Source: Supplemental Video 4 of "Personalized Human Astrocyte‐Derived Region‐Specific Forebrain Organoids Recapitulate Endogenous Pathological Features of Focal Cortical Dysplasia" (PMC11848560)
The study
The authors reprogram astrocytes, isolated from brain tissue of patients with focal cortical dysplasia type II (a cortical malformation causing drug-resistant epilepsy), into induced pluripotent stem cells. They grow these into dorsal or ventral forebrain organoids (DFOs, VFOs) and compare their cells, gene expression and activity with controls.

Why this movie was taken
It is part of the functional examination of selected regions in some patient organoids. Two live, intact dorsal forebrain organoids are shown side by side, labelled DFO-P2 (patient 2, left) and DFO-P5 (patient 5, right). Both are loaded with the calcium dye Fluo-4 AM (green, brighter when calcium rises). There is no control panel. No clock or scale bar is visible in the supplied frames; the organoids' exact age, the frame interval and the playback speed are not stated for this movie.

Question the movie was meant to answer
Does the calcium signal in these organoid regions change over time, and if so where, with what timing, and is there any accompanying movement?

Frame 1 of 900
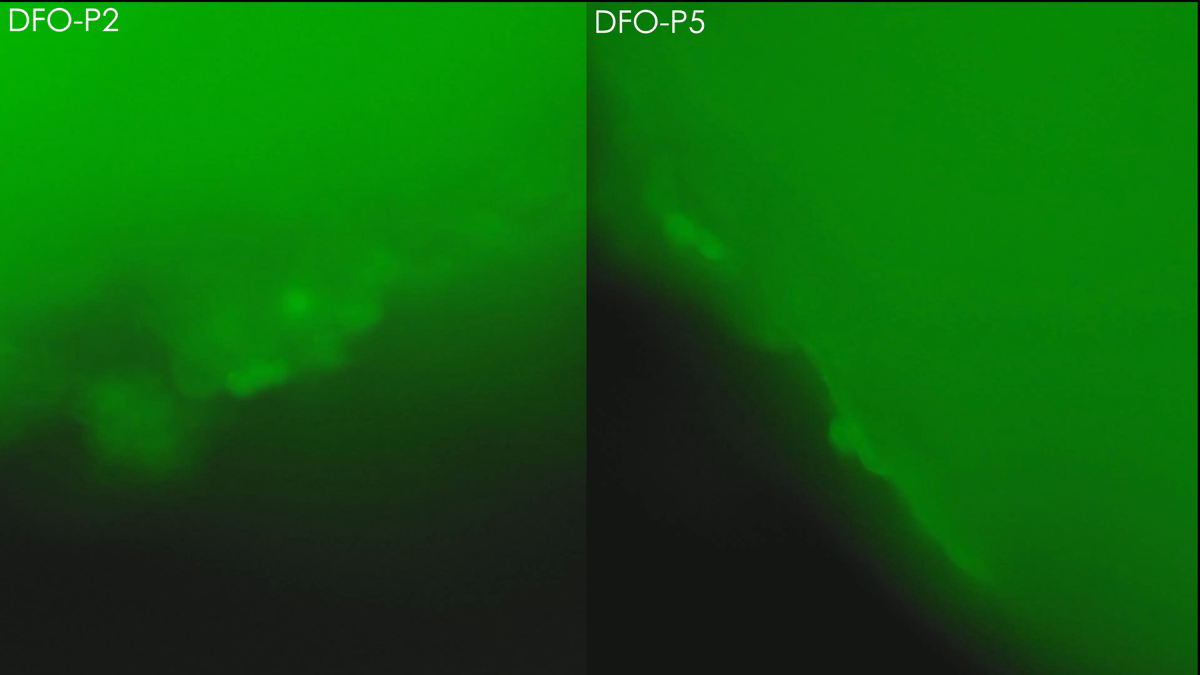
Each organoid is a ball of patient-derived tissue patterned toward dorsal forebrain, which in other work yields radial-glia-like progenitors, excitatory neurons and, later, astrocytes. Fluo-4 AM enters cells, where esterases trap it, and it brightens as it binds free cytosolic calcium. Resting cells hold calcium near 100 nM by pumping it out or into the endoplasmic reticulum. Firing neurons admit it through voltage-gated channels and NMDA receptors, giving fast rises with slower decay; glia and progenitors mostly release it from internal stores, giving slower waves. Calcium can also drive actomyosin contraction in contractile cells, so the recording asks both whether calcium fluctuates and whether tissue moves with it.

For now both organoids show only a baseline. The thick interior of each gives a diffuse glow summed from many out-of-focus cells, so individual cells cannot be resolved there. At the P2 margin, lobed tissue bulges outward, with a compact bright spot and a brighter strip at its edge; the P5 margin is smoother, with a few small bright bodies, probably cells or small clusters. These may hold more calcium, but more dye, thicker tissue, better focus or damaged membranes would look the same. One frame cannot show activity, and shape alone does not identify the cell types.

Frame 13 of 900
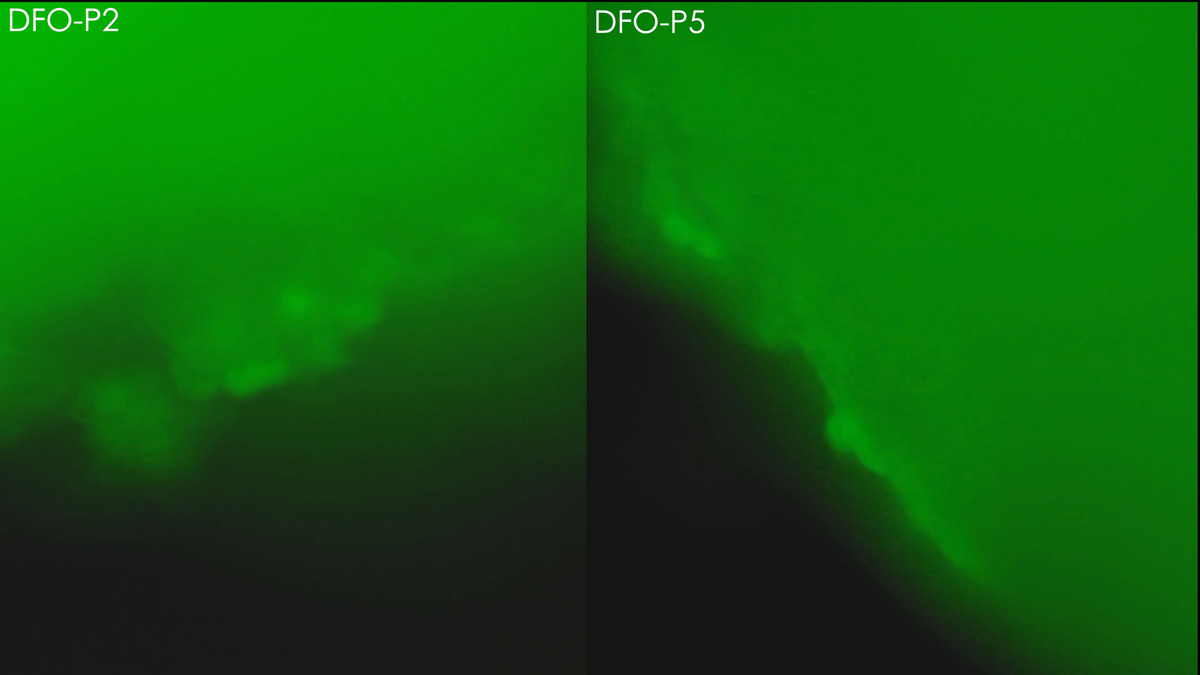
The P5 margin begins a shared calcium rise at the end of this interval. It holds a steady baseline through frame 11, then by 13 the paired bodies, the tissue beside them, the band just inside the rim, the single marginal body and the margin beyond it have all brightened together. Such a near-simultaneous onset suits electrically coupled cells, through synaptic firing or gap junctions that open voltage-gated calcium channels in all of them; a slow wave of store release should spread visibly from one end.

The tissue moves as well: the single body shifts along the rim toward the paired bodies by about a seventh of its own width, so the cells that raise calcium may also be pulling, although brightening could exaggerate the shift.

In P2 the shared lobes stay quiet, but the end lobe next to the blurred neighbour brightens modestly on its own near frame 9, and the compact spot dims slowly from the start. Some of these cells can therefore change their calcium alone. The deep P5 interior barely changes, so the event belongs to the edge.

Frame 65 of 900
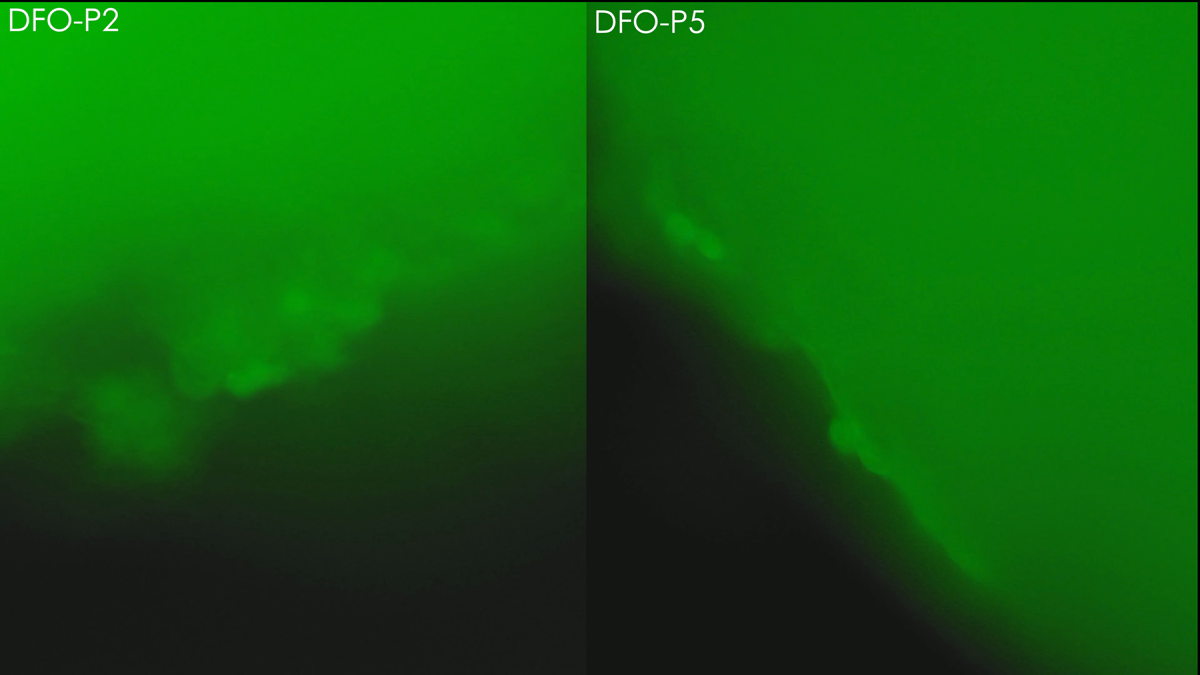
The lobed tissue at the P2 margin fires a shared calcium transient and shifts with it. Near frame 36 all its lobes, including the far-end one, begin brightening within about a frame of each other, peak at 39 and are nearly at rest by 50. The strip and neighbouring lobes slide toward the far end by roughly a tenth of a lobe's width, furthest at 41, while the far-end lobe is drawn inward; they are back by about 49. The separate, blurred lobe stays flat in calcium but is dragged a little the same way. A displacement that peaks after the calcium and carries a silent neighbour is real movement, so contraction is likely; in stem-cell-derived heart muscle too, shortening starts only after calcium starts to rise [PMC5754453].

The compact spot dims slowly before the burst, so it had entered the movie with raised calcium. The end lobe beside the blurred neighbour rises slightly ahead of the burst.

The P5 rim clears its first event within about 15 frames, its single body moving back, and repeats it at 39–41 at the same size, with the same movement. The two organoids are separate, so their near-matching times do not imply communication.

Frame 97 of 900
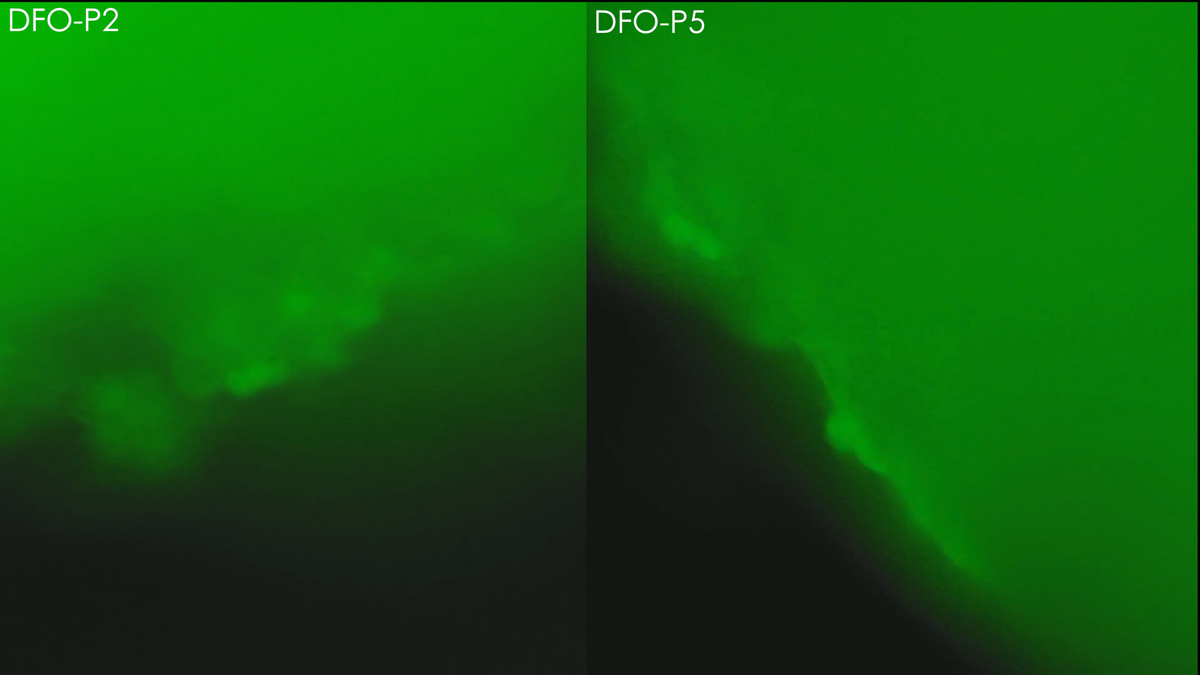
The P2 lobed cluster fires and contracts again, so its transients recur. It rises from frame 79, peaks by 81–83 and is almost back by 92, about 43 frames after the last burst and equally large. A rise faster than the decay suits abrupt calcium entry or release followed by slower pumping, though dye unbinding also shapes the fall; the far-end lobe stays bright longest. The lobes again slide toward the far end, furthest at 85, and return, while the blurred neighbour is pulled along without any calcium rise. The end lobe beside it also brightens weakly by itself near 69.

The P5 rim fires at 66 and again at 96, both times along its whole length and at its earlier size, so it repeats every 27–30 frames in an all-or-none way. Its single body moves toward the paired bodies each time and returns within a few frames, before the calcium has fully cleared. In heart muscle derived from stem cells, contraction also ends before the calcium tail [PMC5754453]. Rhythm and movement together make contractile cells a serious alternative to bursting neurons, but do not identify the cells.

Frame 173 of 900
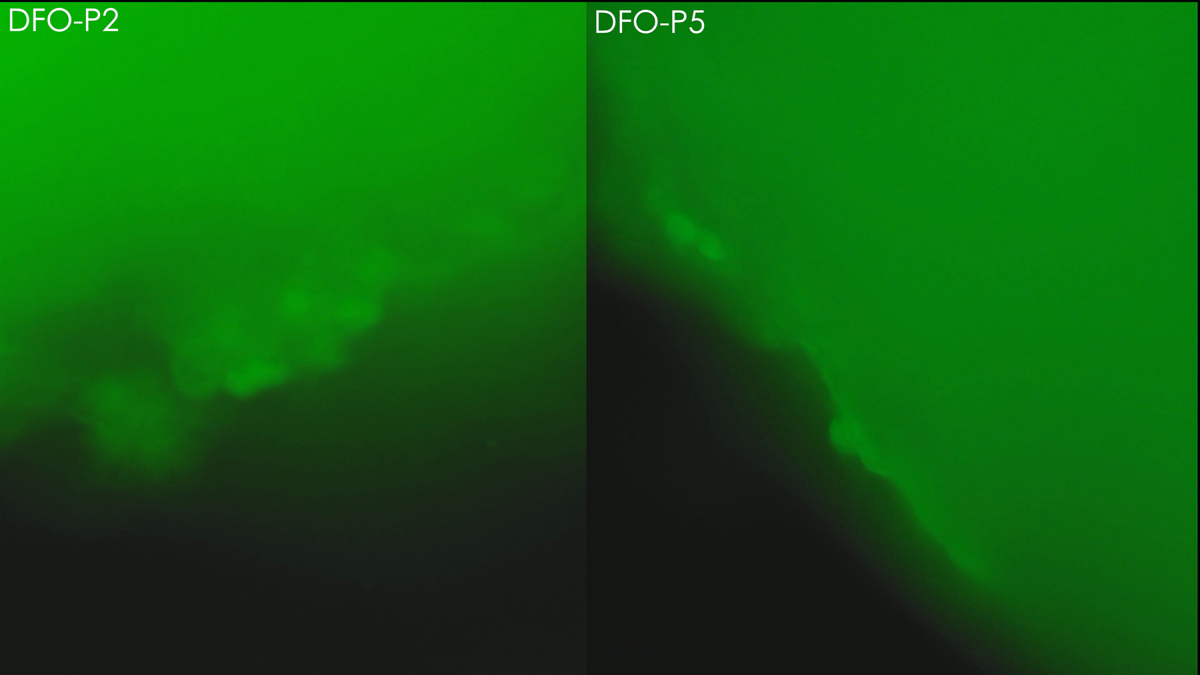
The P5 rim keeps firing its whole coupled population at an even pace. After the event at 96 has cleared, two more start near frames 124 and 154, each recruiting the paired bodies, the tissue beside them, the patch inside the rim, the single body and the margin beyond. They match the earlier events closely in size, and their spacing stays at 28–30 frames, so the cells behave as one excitable unit. The single body moves toward the paired bodies in both events and returns, so contraction accompanies every event.

The P2 cluster bursts from 122, peaks at 125 and clears by about 137, 43 frames after its last burst. Its lobes slide toward the far end once more, reaching their limit at about 129, and return; the blurred neighbour stays flat and is only tugged.

Between bursts the end lobe beside the blurred neighbour brightens weakly alone near 109 and 149, and again by 173 while the other lobes are barely above rest. Its cells may have a local rhythm of their own that is not strong enough to recruit the cluster. The cell type remains open.

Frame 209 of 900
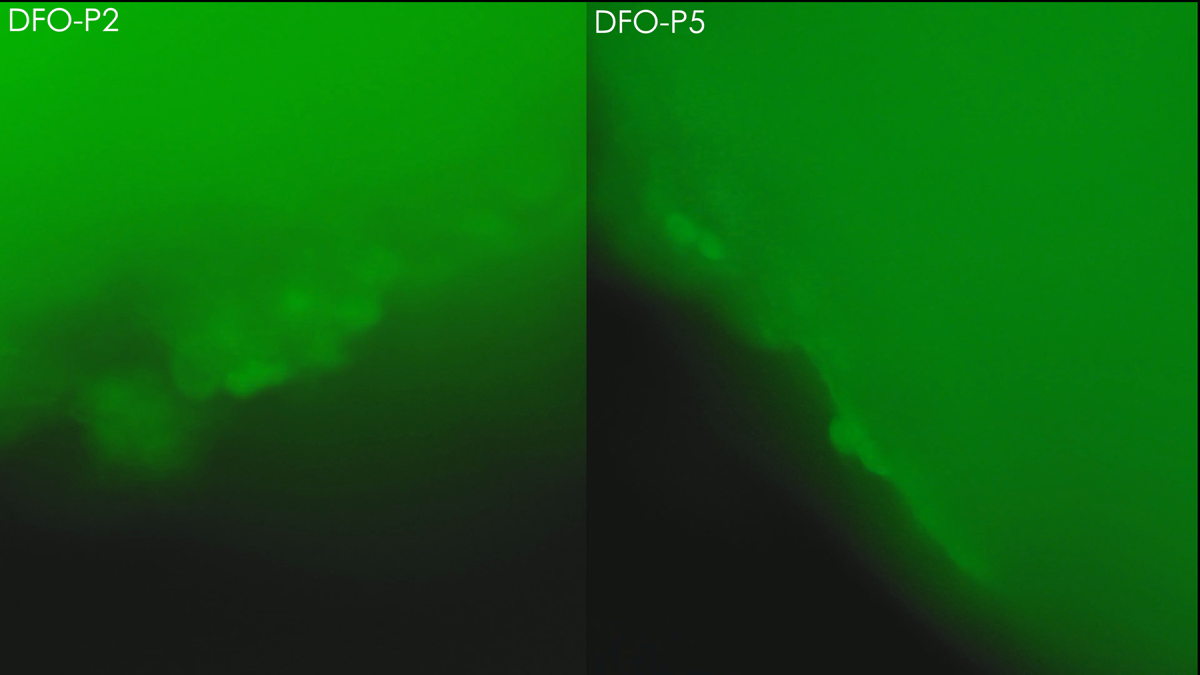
Both organoids fire again, out of step. The P2 cluster begins its burst at about frame 174, is bright throughout at 177–179 and has nearly recovered by 190. At 173 only its end lobe was clearly raised, so that lobe may reach threshold first. About 52 frames separate this burst from the one at 122, a little longer than the earlier 43. The lobes slide toward the far end as before, furthest near 179, and the blurred neighbour stays flat but is dragged slightly. The end lobe brightens weakly alone again near 205.

The P5 rim is quiet at 179, then starts near 182 and peaks by 185, recruiting the paired bodies, the tissue beside them, the patch inside the rim, the single body and the margin beyond. The gap from the last event is 28 frames. Most of the signal clears within about 13 frames, so calcium removal is quick compared with the spacing between events. The single body moves toward the paired bodies and is back before calcium has fully cleared. At 209 the rim tissue is just beginning to brighten again.

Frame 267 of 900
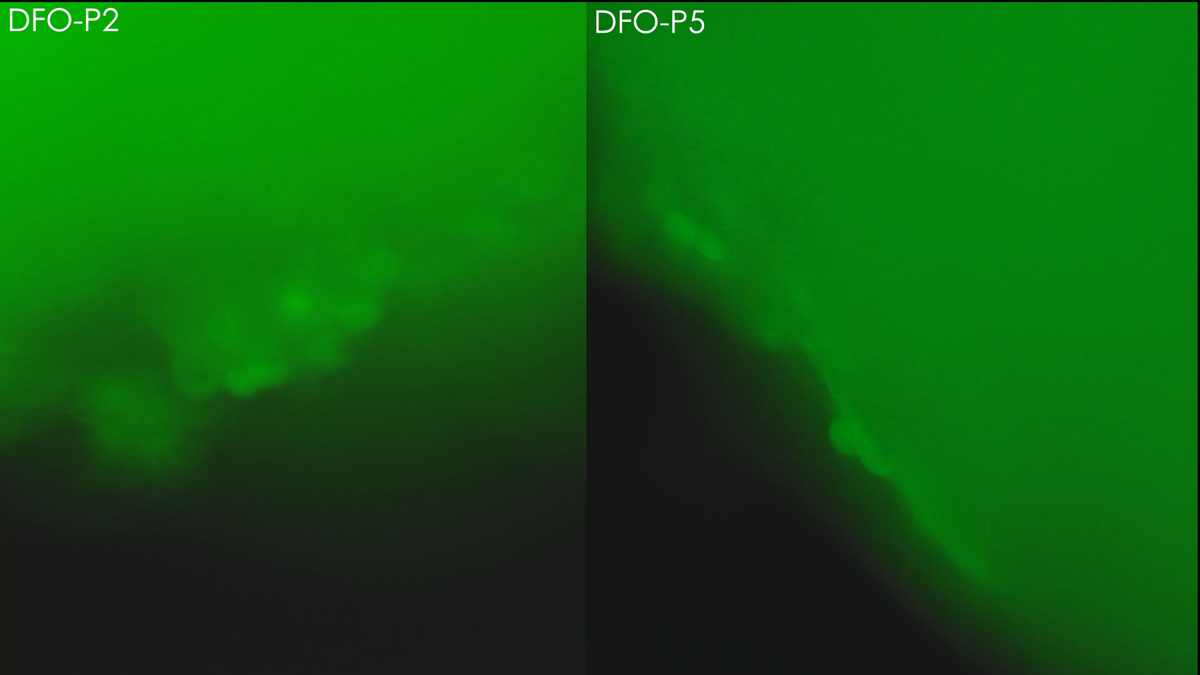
The compact spot inside the P2 cluster shows a second, slower calcium signal of its own. The whole cluster fires together from about frame 218, 43 frames after the last burst, slides toward the far end by 223, and is nearly at rest by 235. The spot instead keeps brightening, peaks near 247 while its neighbours are quiet, and is fading by 267. A focus change should also have altered nearby lobes, and its recovery argues against a dying cell filling with calcium. Prolonged release from internal stores could explain the slow rise and fall, but so could sustained firing with slow clearance. The spot shares the cluster's bursts yet can also act alone, so coupling does not dictate all its calcium.

Near 237 the cluster and its blurred neighbour are pulled slightly inward together with no burst in either. The pull therefore probably comes from other contracting tissue in P2, out of view or too deep to resolve.

The P5 rim fires twice at full size, near 210 and 236, keeping spacings of 26–28 frames, and its single body moves with each event.

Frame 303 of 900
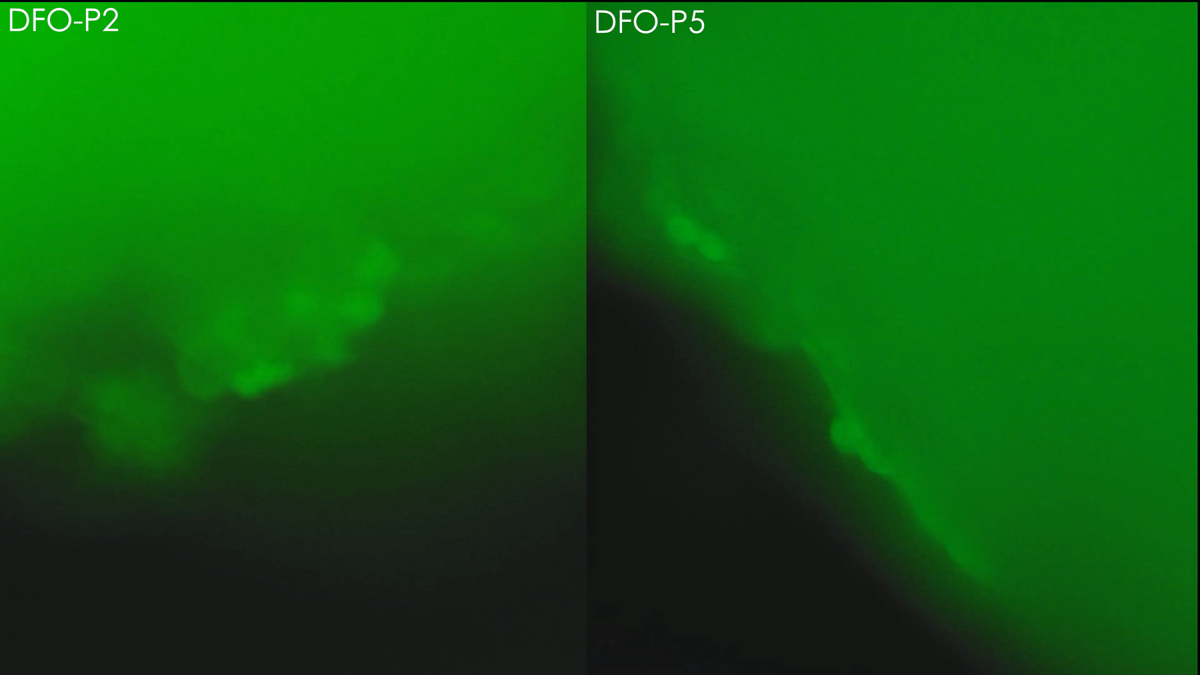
The P2 cluster fires as a group again after about 78 frames, nearly twice its earlier gap. No burst occurs in between, so the trigger truly paused or failed once. Its lobes begin to brighten at 295, peak at 297–299 and have cleared much of their calcium by 303, the far-end lobe again slowest. They slide toward the far end as in every burst and are already on their way back at 303, which fits contraction followed by relaxation. The blurred neighbour shows no calcium transient.

The whole P2 picture jumps to its opening brightness between about 277 and 301 and then drops back, an imaging or editing fault, so the spot's apparent brightening then is not calcium. Allowing for that jump, the spot finishes its slow decline, joins the burst and falls with its neighbours. Its prolonged signal was therefore a single event, and there is no sign that the burst emptied its stores.

The P5 rim fires at full size near 268 and 294, gaps of 32 and 26 frames, again along its whole length and with the single body shifting toward the paired bodies.

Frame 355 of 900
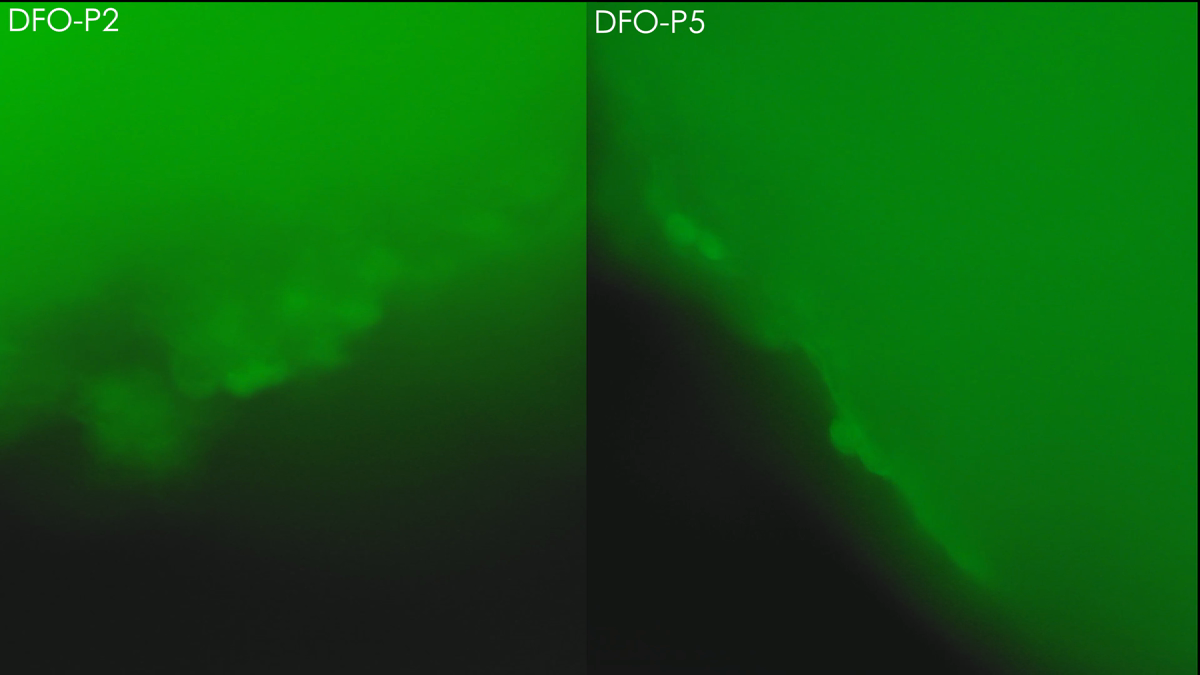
The P5 rim fires once in this interval, again as a whole. It starts near frame 328 and at 329 the paired bodies, the tissue beside them, the patch just inside the rim and the single body are all bright; most of this clears by about 341. The gap of 33 frames is slightly longer than the 26–32 before it, while the size is unchanged, so the cells respond fully each time they are triggered. The single body moves toward the paired bodies at the peak and returns within a few frames, as in every event.

The P2 cluster finishes its decay and returns to its resting place by about 309, which fits relaxation after contraction. It then rests, with no burst through 355, and the compact spot falls to a low, steady level. The end lobe beside the blurred neighbour brightens weakly alone near 329, close to P5's event but in a separate organoid. Near 351 the cluster and the blurred neighbour are pulled slightly inward together without a burst in either, as near 237, so another contracting region of P2 is probably tugging on both.

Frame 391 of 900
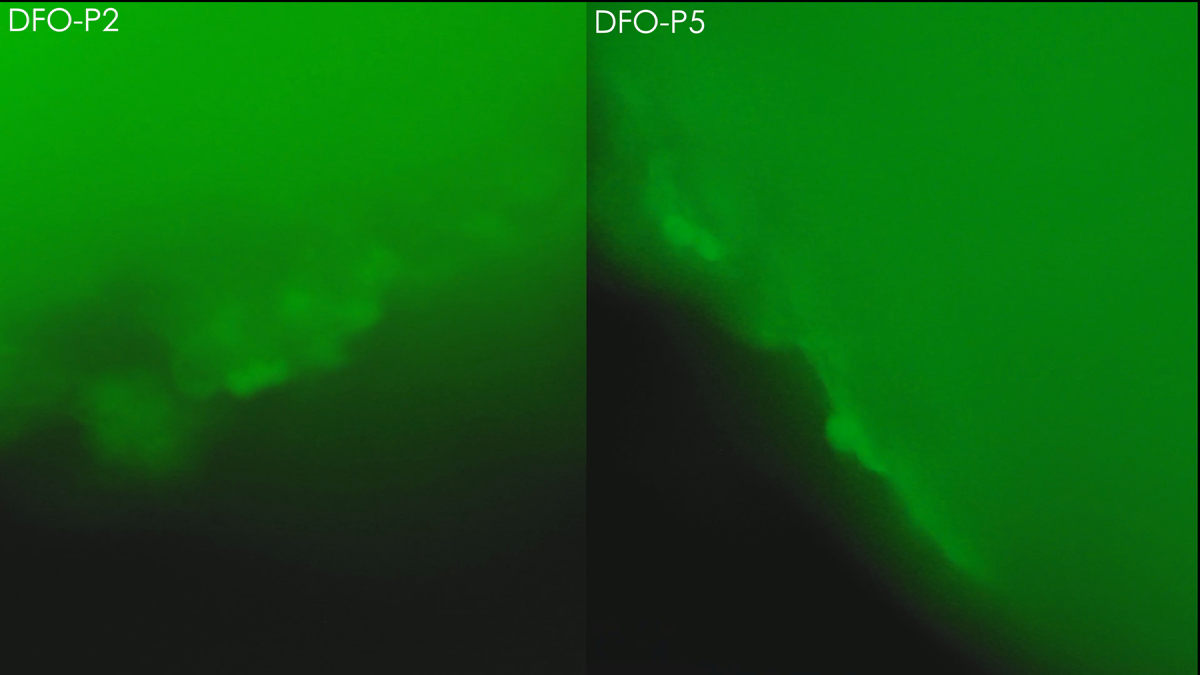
The P5 rim keeps firing its whole population, near frame 357 and again at 390, with gaps of 29 and 33 frames. Both events reach the same size and include the paired bodies, the adjoining tissue, the patch inside the rim, the single body and the margin beyond it. The first clears within about 15 frames; the second is at its height at 391. Equal responses after slightly different rests suggest that the cells recover fully between triggers. The single body shifts toward the paired bodies both times, and returns after the first.

The P2 cluster fires together from 374, peaks at 377 and has mostly recovered by 385, with its far-end lobe again clearing late. This is 79 frames after its last burst, with none in between, so two long gaps follow four of 43–52. The size of the burst is unchanged, so the longer rest neither strengthens nor weakens it. The lobes slide toward the far end, furthest near 379, and are back well before 391. The blurred neighbour stays flat and is only dragged.

